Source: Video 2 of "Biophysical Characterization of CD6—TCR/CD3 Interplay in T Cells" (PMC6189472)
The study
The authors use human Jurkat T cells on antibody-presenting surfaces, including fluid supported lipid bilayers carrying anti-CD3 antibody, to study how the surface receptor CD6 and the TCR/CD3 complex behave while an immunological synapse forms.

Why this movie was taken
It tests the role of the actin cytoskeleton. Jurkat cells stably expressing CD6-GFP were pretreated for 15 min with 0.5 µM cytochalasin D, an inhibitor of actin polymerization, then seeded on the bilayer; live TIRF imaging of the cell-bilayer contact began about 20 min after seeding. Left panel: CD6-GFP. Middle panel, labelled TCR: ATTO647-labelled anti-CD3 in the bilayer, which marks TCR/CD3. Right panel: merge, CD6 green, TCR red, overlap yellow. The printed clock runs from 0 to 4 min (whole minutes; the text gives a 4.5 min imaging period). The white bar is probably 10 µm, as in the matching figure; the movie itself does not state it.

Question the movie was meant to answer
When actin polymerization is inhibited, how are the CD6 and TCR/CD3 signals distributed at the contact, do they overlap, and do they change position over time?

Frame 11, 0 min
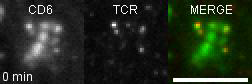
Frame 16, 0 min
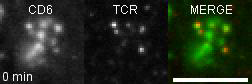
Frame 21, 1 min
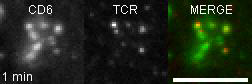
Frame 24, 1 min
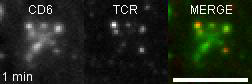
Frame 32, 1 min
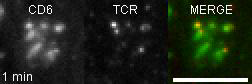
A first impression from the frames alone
CD6 lines of changing direction repeatedly start at or pass beside one fixed central site. Seen: linear CD6 structures about 2 to 5.5 µm long (if the bar is 10 µm) form, bend, break and re-form in different directions. They include an outward streak (frames 11-21), a new streak in place of two branches (43 to 44), a curve to the side punctum (50-51), a line across the contact (78), an arc (80) and outward streaks (88, 97, 100). Most begin at, or run close beside, the same central focus, which hardly moves from about frame 17 on. A faint anti-CD3 spot lies there from the start. No matching TCR fills the lines. Inference: random undulation should not favour one hinge. One option is membrane ridges pinned at a small engaged-TCR contact. Another is CD6-carrying recycling tubules on microtubules radiating from a docked centrosome, which cytochalasin D does not target. Restructuring over microns between consecutive frames (a few seconds by the printed clock) is faster than expected for slow cortical flow.

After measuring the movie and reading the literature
Restless CD6 lines with no proven hinge
In one T cell treated with a drug that blocks actin assembly, bright lines of the receptor CD6 keep forming and breaking up while most bright spots around them stay put, but measurement does not show that the lines swing from one special central point.

This is one cell in one movie, with no treated replicate and no matched control. The hinge claim, which needed a convergence test, failed it. Only 13 of 90 straight moving CD6 segments point at the central focus, 14.4% against 13.3% for random rotation (p=0.44), and two other thresholds agree. The same test found a planted hinge clearly (98.8% against 15.4%) and stayed quiet for unpinned lines. The mechanism, membrane or tubule, is untested because no membrane, microtubule, endosome or actin label is present.

What is seen is sound. On a bilayer with anti-CD3, under cytochalasin D, most CD6 puncta hold position, although anti-CD3 near the upper right punctum is itself mobile. Between them CD6 lines and patches form, bend and break at three times background variation, losing pattern correlation from 0.78 over one frame to 0.03 over twenty, at 3 s per frame. The central focus is real and cleanly resolved in 56 of 57 frames from frame 44. Its faint anti-CD3 signal is no brighter than specks elsewhere, so calling it an engaged contact is inference.

Some measurements favour the first reader. Twelve of the 13 pointing segments meet the focus near an end, and spokes are present there in 62 of 100 frames, above five of six other puncta; but one punctum reaches 65 and puncta-free points reach 76. Four of nine named lines pass within 0.2 um; five miss by 0.38-0.92 um. A weak or intermittent hinge therefore remains possible.

My reading is slack plasma membrane entering the TIRF zone as folds, about 0.6. Lines that appear to broaden into patches fit it (by eye). A version with several pins is not established either: only one punctum exceeded rotation chance, at two of three thresholds, and some fell below. Residual actin protrusion and tubules stay open. A weak red signal in the lines is explained by bleed-through.

The nearest paper is the source itself. It states that TCR-poor CD6 clusters are 'not completely immobile', and its Figure 4B kymograph plots wandering CD6 between stable tracks. Rapid membrane motion at small T-cell contacts, topography loss under actin drugs and actin-independent contact stabilisation are also in print. Only the line geometry and its turnover in this cell are left as new, so interest is low.

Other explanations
1. One privileged hinge at a small TCR contact: for, 12 of 13 pointing segments end there and spokes in 62 of 100 frames; against, pointing is at the rotation-chance level at all three thresholds and a planted hinge would have been detected. A weak or intermittent hinge is not excluded. 0.10.
2. CD6 recycling tubules on microtubules from a docked centrosome: cytochalasin D does not target microtubules and a mobile endocytic network exists in T cells (PMC5913236). Against: no convergence, and broad patches. Widths of 0.7-1.2 um against 0.8 um for a punctum do not discriminate. No tubulin, centrosome or endosome label. 0.13.
3. Residual actin-based protrusion under incomplete block (0.5 uM, 15 min): no actin label in this cell; an arm extends at frames 84-85, and untreated cells show CD6 spikes. 0.14.
4. Imaging artefact: puncta do not drift with the lines, no repeated frames (minimum whole-panel difference 5.3), background steady. Compression and upscaling do affect widths and faint TCR values. 0.03.
Anti-CD3 in the lines: weak dynamic CD6-TCR correlation (0.18 against shift null 0.003, SD 0.028; slope 0.045) is no larger than the 6-8% red signal at CD6-bright, TCR-poor spots, so bleed-through or codec mixing suffices.

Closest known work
Nearest: PMC6189472, the source (opened): same cell; static CD6-TCR clusters and TCR-poor CD6 that is 'not completely immobile', plotted in Figure 4B. Left as new: only the line geometry and its measured turnover, in one cell.
PMC4361759 (opened by search terms): TIRF of T-lymphocyte membrane; small contacts with little lateral motion and vertical motion within seconds. Differs: microvillar tips, no micron-long lines in the passages read.
PMC10036606 (opened by search terms): cytochalasin D and latrunculin B cause loss of T-cell membrane topography. Differs: no CD6 lines in the passages read.
PMC9178122 (opened by search terms): review, antigen-engaged microvillar stabilisation independent of actin, citing Cai 2017 (PMC6364556 tried, not available).
PMC5913236 (opened by search terms): T-cell mobile endocytic network, flotillin vesicles relying on microtubules rather than actin; nearest support for the tubule rival.
PMC5821895 (opened by search terms): early TCR contacts at microvilli, modelled thermal fluctuation; not lines.
PMC12936205, PMC2912367, PMC5731749: search summaries only.

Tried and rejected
Whole-component axis fit: only 39 components, merged with puncta; the focus had 13% of axes within 3 px against 36% at TR. Replaced by baseline-subtracted segments with planted controls. A scanned best point about 0.85 um away at (49,43) scored 37.8% against 22.6% by rotation; this is post hoc, and it sits amid the lower-half folds. Anti-CD3 inside moving lines: rejected as compatible with bleed-through. Several-pin convergence: not above chance at most sites. Video 1 correlations differ in interval (about 1.2 s), scale and stage, so were not used as a speed control. The spoke test excludes the innermost 2 px but does not otherwise correct for position in the footprint.

